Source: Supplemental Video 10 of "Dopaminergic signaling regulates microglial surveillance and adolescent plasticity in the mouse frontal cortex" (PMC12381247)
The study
The authors use two-photon imaging through a chronic cranial window in awake, head-fixed mice to watch microglia and dopamine axons in frontal cortex (area M2), and test how dopamine signalling relates to microglial behaviour in adolescents and adults.

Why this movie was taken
It belongs to the drug experiments in adolescents. A Cx3cr1-GFP x Th-Cre mouse, with virus giving channelrhodopsin-2-tdTomato to midbrain (VTA) dopamine neurons, received the D2 receptor agonist quinpirole (Quin, 1 mg/kg, i.p.) about 15 min before blue-light stimulation of the dopamine axons (473 nm, one brief 50 Hz train per min for 10 min). The movie covers the period after stimulation; saline and D1-antagonist movies are its companions. Single greyscale panel, taken to be the GFP signal of microglia; axons are not shown. Each frame is a 30 µm maximum projection, 10 min apart, labelled 10 to 80 min (whether zero is the start or end of stimulation is not stated for the movie). Scale bar 20 µm.

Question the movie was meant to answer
With quinpirole given, what do microglial processes do, if anything, in the period after dopamine-axon stimulation?

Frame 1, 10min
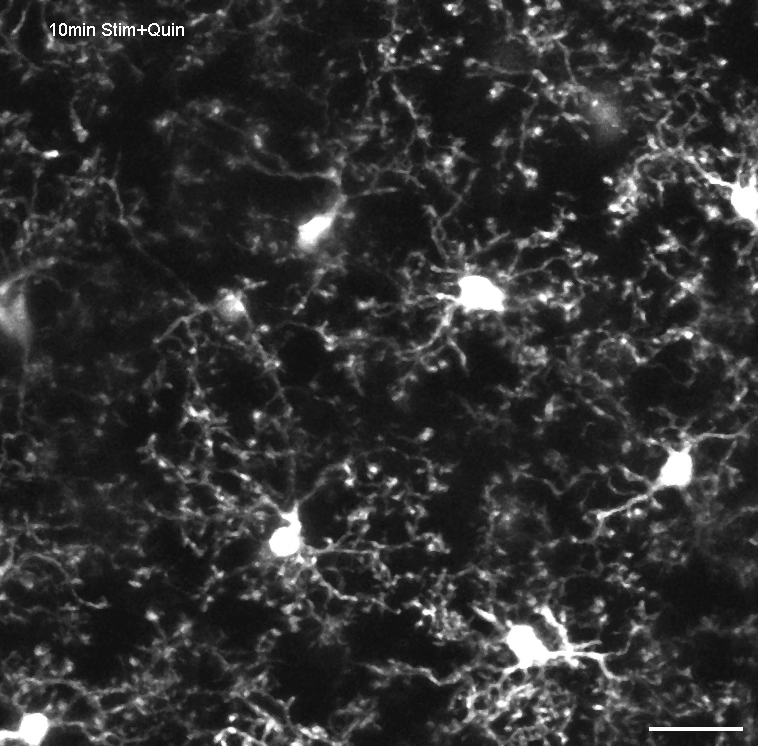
The microglia here are ramified, the surveying form of the brain's resident immune cells. Compact GFP-filled bodies, mostly some 40 to 60 µm apart, send a few primary branches into fine arbors that together cover much of the cortex, each cell largely keeping its own territory. Dark gaps are probably neuronal bodies and vessels, which lack GFP; below one cell, fine processes form a basket, perhaps around a neuron.

In other work, such somata stay put while processes extend and retract within minutes, touching synapses and axons and growing toward cues such as ATP through P2Y12 receptors. Midbrain dopamine axons, unseen here, run through this meshwork. Their stimulation should release dopamine, while quinpirole activates Gi-coupled D2-type receptors, on microglia, on neurons, or as autoreceptors that curb dopamine release. The test is whether processes still gather, withdraw or simply keep surveying under this drug.

At 10 min, the arbors are intact, without the thick, stubby branches of strongly reactive cells. Many branches end in bulbous tips, and one cell's processes bunch into a dense tuft beside a process-poor gap. Bulbous tips can accompany directed growth, but also occur in ordinary surveillance; without a pre-stimulation frame, neither can be called a response.

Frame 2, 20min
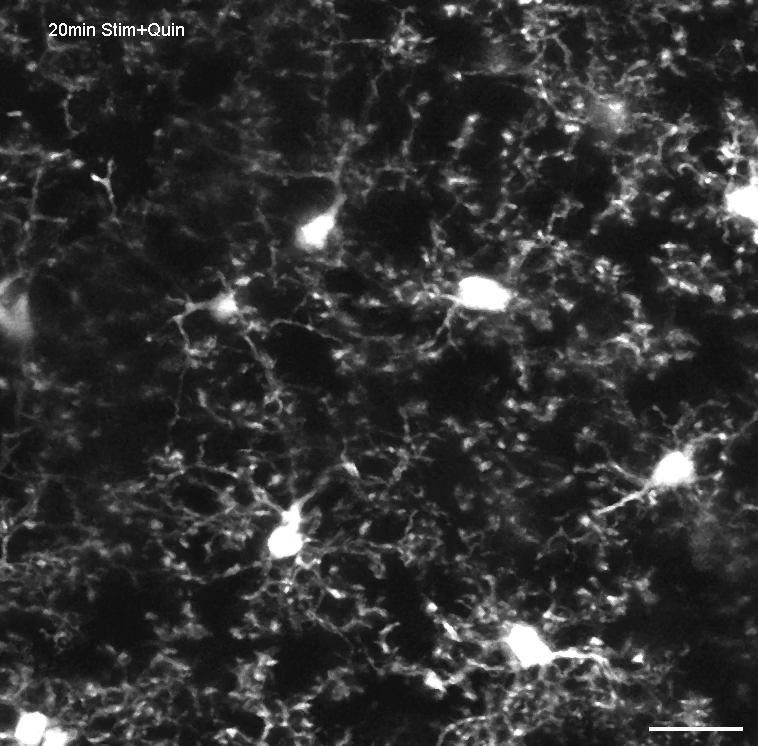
The microglia remodel their fine processes while their somata hold position, as expected of surveying cells. The dense tuft noted earlier has loosened into a more open spray, and fine processes now occupy part of the process-poor gap beside it. The edge cell that bore the tuft has also lost its clear primary branch, leaving knobby segments, and the neighbouring cell has lost several radial branches on the side facing the gap. Below, the basket of fine processes persists, although two stout branches on the other side of that soma are no longer distinct.

About two-thirds of the fine-process signal has changed place. Ten minutes is ample for actin-driven extension and retraction to redraw an arbor, so much of this is probably continued motility under quinpirole. No shared direction appears, and the tuft looks transient rather than the start of sustained growth. Both frames are scaled to the same brightness distribution, which could hide a moderate overall expansion or withdrawal. A stout primary branch is unlikely to vanish this fast, and parts of the field seem slightly displaced, so a depth shift or movement of the awake mouse probably adds to the losses; they cannot be read as drug-induced retraction.

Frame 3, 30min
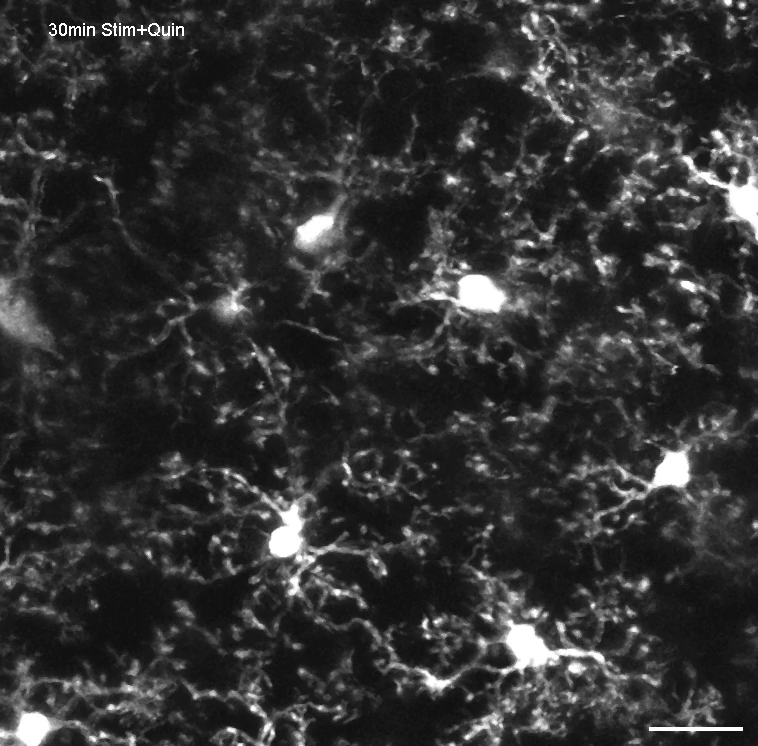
The microglia keep redrawing their arbors around stationary somata, and the clearest gain now lies between two neighbours. The bottom cell's long branch, carrying a bright knot, runs on without a visible break into the processes beneath the central soma, across roughly 24 µm where only a thin strand ran at 20 min. This could be a process extending along a neighbour's border, or two cells' branches overlapping in the 30 µm projection; contact is not shown. Beneath the central soma itself, a looped mesh is replaced by short, thicker branches.

The edge cell's stout primary branch is visible again in its 10 min position after being reduced to knobby segments at 20 min, so it probably moved out of and back into the imaged depth rather than regrowing. The right-hand cell's single straight branch gives way to several finer forks while processes on its opposite side fade, and a nearby cluster of bulbous segments becomes a finer, hazier patch. Such local exchange probably reflects actin-based extension and retraction. Bulbous ends are not building up across the field, which gives no sign of wide convergence on a common cue under quinpirole.

The basket has become patchier, and one small soma dims, which also points to a slight depth shift.

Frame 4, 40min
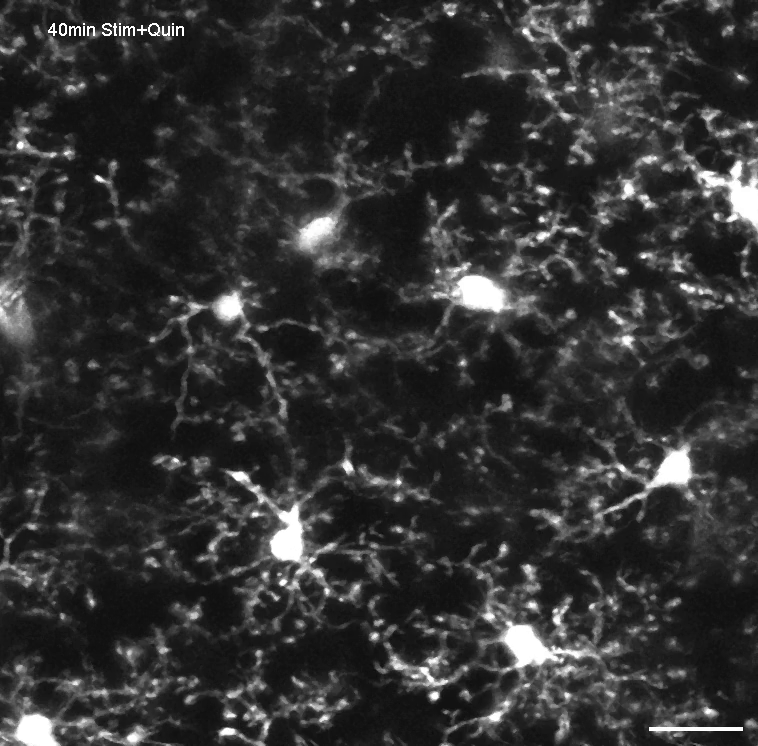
The microglia continue exchanging processes locally, and several of the previous interval's gains have already reversed. The link between the central and bottom cells has broken up, leaving the bottom cell's branch ending in a frayed, knobby cluster. Under the central soma, fine loops return where short, thick branches had stood. The edge cell's primary branch is now a shorter, knobby stump with finer twigs beyond it. Between that cell and its neighbour, the processes form distinct forks, one curved branch and scattered bulbous ends, while the hazy patch below them thins.

This give and take fits surveillance, in which actin-driven extensions that meet no lasting cue are probably withdrawn. Bulbous ends are more conspicuous between the two cells, and one knot on the edge cell's side is especially bright, but most remain dispersed and do not mark a shared target, so directed growth under quinpirole still lacks support.

The small soma that dimmed earlier is bright again with clear branches, while the elongated soma beside it fades. That strengthens the case for a depth shift or tilt, so the small cell's apparent regrowth is probably not real extension.

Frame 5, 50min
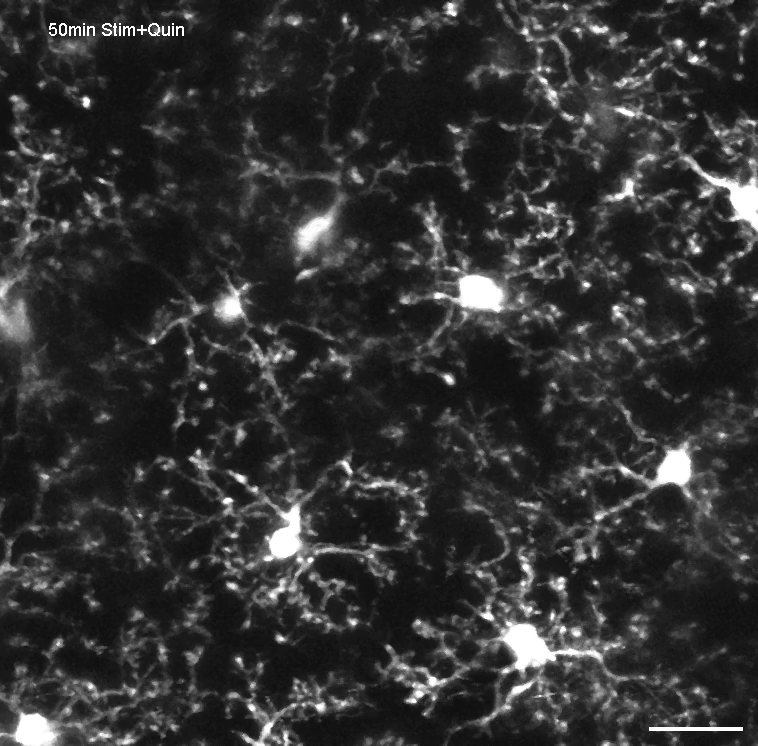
The microglia are still redrawing their arbors around fixed somata, with the clearest change now in how processes border the dark gaps. The central cell's upper branch extends farther and bends down toward a lower, straighter branch that is now more continuous, so the two nearly enclose a gap. A curved process from the direction of the bottom cell lines another. If these gaps hold neuronal bodies, the processes are probably surveying their surfaces, though contact cannot be shown here. Beneath the central soma the fine loops have become a compact, knobby mesh, so gains and losses remain mixed.

Between the edge cell and its neighbour, most bulbous ends give way to a finer lattice. The exception is the edge cell's bright knot, which keeps its position and now sits at a branch point. It may be a process swelling or a lasting local contact, but one knot is not field-wide gathering under quinpirole.

The edge cell's long primary branch is back on the same course, so its shortening at 40 min may have been partly a depth shift rather than true retraction. The small soma dims again while slender branches emerge above the elongated one, consistent with a shifting plane.

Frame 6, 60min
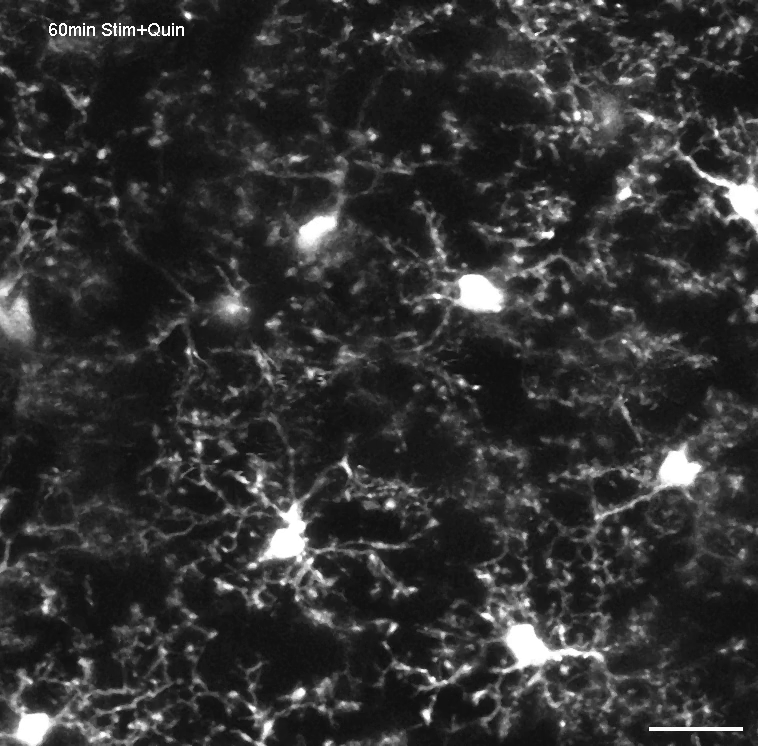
The microglia keep remodelling around fixed somata, and the central cell again shows gains beside losses. Its lower branch now clearly divides: one arm curves up along the far side of the gap, while the other turns away and ends in a small fork. Beneath the soma, the compact mesh has given way to short, diverging branches above a more open area. The upper branch's thick end breaks into finer segments, and the bottom cell's curved process largely fades, so the gap borders are being redrawn rather than steadily enclosed.

Between the right-hand and bottom cells, processes form a lacier network with many small loops. This is probably surveillance within adjoining territories, since no shared focus or bulbous build-up appears. Motility evidently persists under quinpirole, but without a sustained directional response.

The small soma fades further while the elongated one brightens, and streaking suggests the mouse moved, so some losses, including the right-hand cell's upper branches, may not be retraction.

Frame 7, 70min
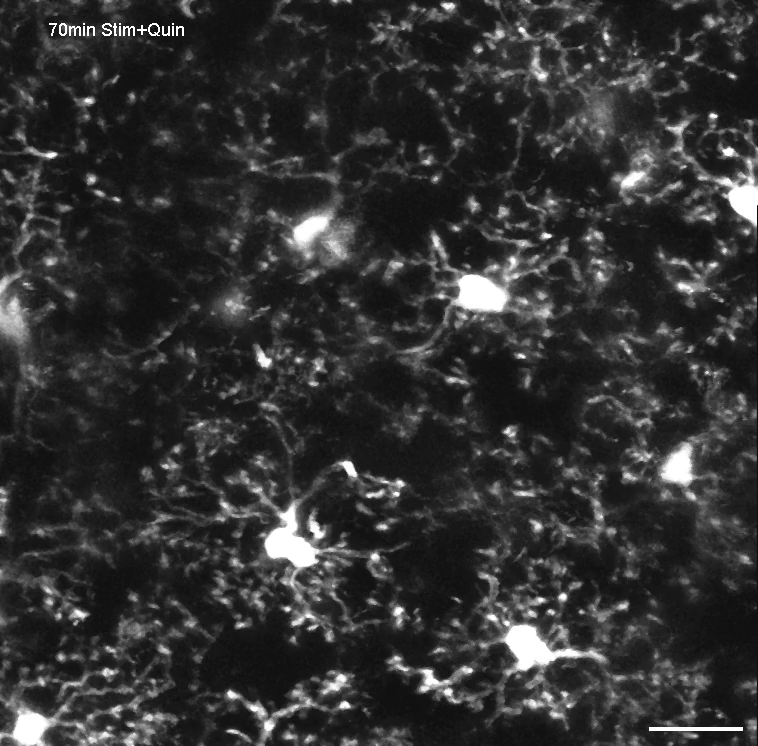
The microglia keep their somata in place and their arbors ramified, but the fine meshwork between them is now more broken. The edge cell's bright knot is an exception: it has become an elongated, brighter body while most neighbouring twigs are faint. A short, bright process end also stands out near the small soma. These are local accumulations of process material, too isolated to show gathering under quinpirole.

The central cell's lower branch is thinner and shorter, its far arm no longer rounds the gap, and its other fork has become a small knobby loop, so the gap is less enclosed. Its soma looks two-lobed, and a short, thick fragment lies in the gap beside the new lobe, much as the soma's neck lies beside the soma. Mouse movement during the stack may well have doubled both, so the fragment is not safe evidence of growth. The bottom cell shows a new stout, curved process.

The right-hand cell's long primary branch has almost vanished. Its soma also looks about a quarter smaller, the small soma has faded further, and many segments are smeared along one direction. Primary branches are usually more stable than twigs, so depth shift and motion probably explain much of this loss rather than withdrawal.

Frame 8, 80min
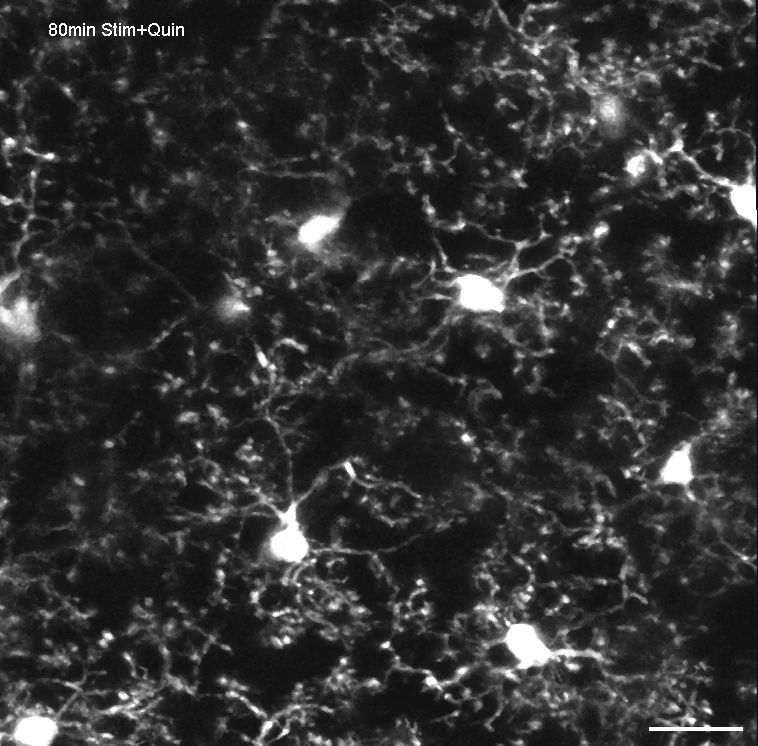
The microglia end the movie still ramified and in place, with connected arbors again spanning the tissue. The central cell's upper branch continues past its bright tip into a fine fork, its lower branch is longer and sends a side arm down toward the bottom cell's branch, and a knobby mesh has re-formed beneath the soma. The cell above and to its right shows clear forks, one leading toward a bulbous end. Less smearing suggests that some of the broken meshwork at 70 min was motion or depth shift. The central soma is single-lobed again and the fragment beside it is gone, as expected if both were movement artefacts.

The edge cell's bright body is now rounded, about 4 µm across, and sits on a curved branch several micrometres from its earlier place. It may be the same swollen process end carried along, a phagocytic cup, or a small cell. The bright end near the small soma also persists, while the bottom cell's curved process has given way to small loops. The right-hand soma is still small and only a faint straight trace marks its long branch, which favours displacement in depth over retraction.

Across the series, processes remodel under quinpirole without sustained, field-wide convergence. Whether total process area rose or fell needs a baseline and unscaled brightness.

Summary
Microglia survey cortex by keeping their somata in place while actin-driven processes extend and retract. Dopamine axons run unseen through this meshwork, and quinpirole could act on microglial, neuronal or axonal D2-type receptors. From 10 to 80 min, the microglia stayed ramified, somata moved less than about 1 µm, and roughly 55 to 70% of the fine-process signal changed place in every interval, most from 10 to 20 min. The edge cell's dense tuft loosened by 20 min, and the bottom cell's basket became patchy by 30 min. The bottom cell's branch linked visually with the central cell's processes at 30 min, then separated by 40 min. The central cell nearly enclosed a dark gap at 50 min and redrew that border by 60 min. Primary branches were steadier: the central cell's upper branch kept its bend and bright tip from 10 to 80 min, and the edge cell's main branch kept returning on one course. Depth shifts and mouse movement explain some changes, probably including the right-hand cell's long branch, which faded after 60 min while its soma also looked smaller.

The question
Partly. With quinpirole given, microglial processes keep remodelling without sustained, field-wide convergence; the 30, 40, 50, 60 and 80 min frames show this best. But the expected response is a change in amount of surveillance, which depends on process speed, number and length [PMC5783715]. The authors' captions say surveillance rises after stimulation with saline and that quinpirole prevents the rise. This movie alone cannot show that. Turnover between frames, about 56 to 71%, overlaps that in the saline (58 to 62%) and unstimulated (55 to 71%) movies, and tissue visited by 80 min is about 56 to 57% in all three. Frames within each movie have nearly matched brightness distributions, which would largely hide a loss of a quarter of the process area, so neither expansion nor withdrawal can be read from coverage. There is also no pre-stimulation frame, the axons are hidden, and brief contacts fall between frames. Unscaled area measurements against baseline in several mice are needed.

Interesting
1. The bottom cell's basket at 10 min, patchy by 30 min, may be a temporary wrapping of a neuronal body. Elsewhere, ramified microglia contact neuronal somata at junctions where P2Y12 is a key component [PMC12782555]. Confidence is low to moderate, because the body is unseen and depth shifted. Neuronal labelling with faster, thinner stacks, with and without P2Y12 block, would test it.

2. The edge cell kept bright material near one site: a tuft at 10 min, a knot staying within about 1 µm from 40 to 60 min, an elongated body at 70 min, and a rounded body about 4 µm across on a curved branch at 80 min, some 6 µm from the 60 min position. It could be a phagocytic cup, a swollen ending or another small cell. Confidence is moderate that the 40 to 60 min knot is one structure, low that all are linked. Lysosomal, synaptic and axonal markers with faster imaging would distinguish these.

3. The central and bottom cells' processes met in projection at 30 min, parted by 40 min, and the central cell's side arm came down toward the same branch at 80 min, while that knotted branch persisted. A steady branch may set a border that labile twigs revisit. Confidence is low, because overlap in depth looks the same. Two-colour labelling of neighbouring microglia in motion-corrected volumes would test it.

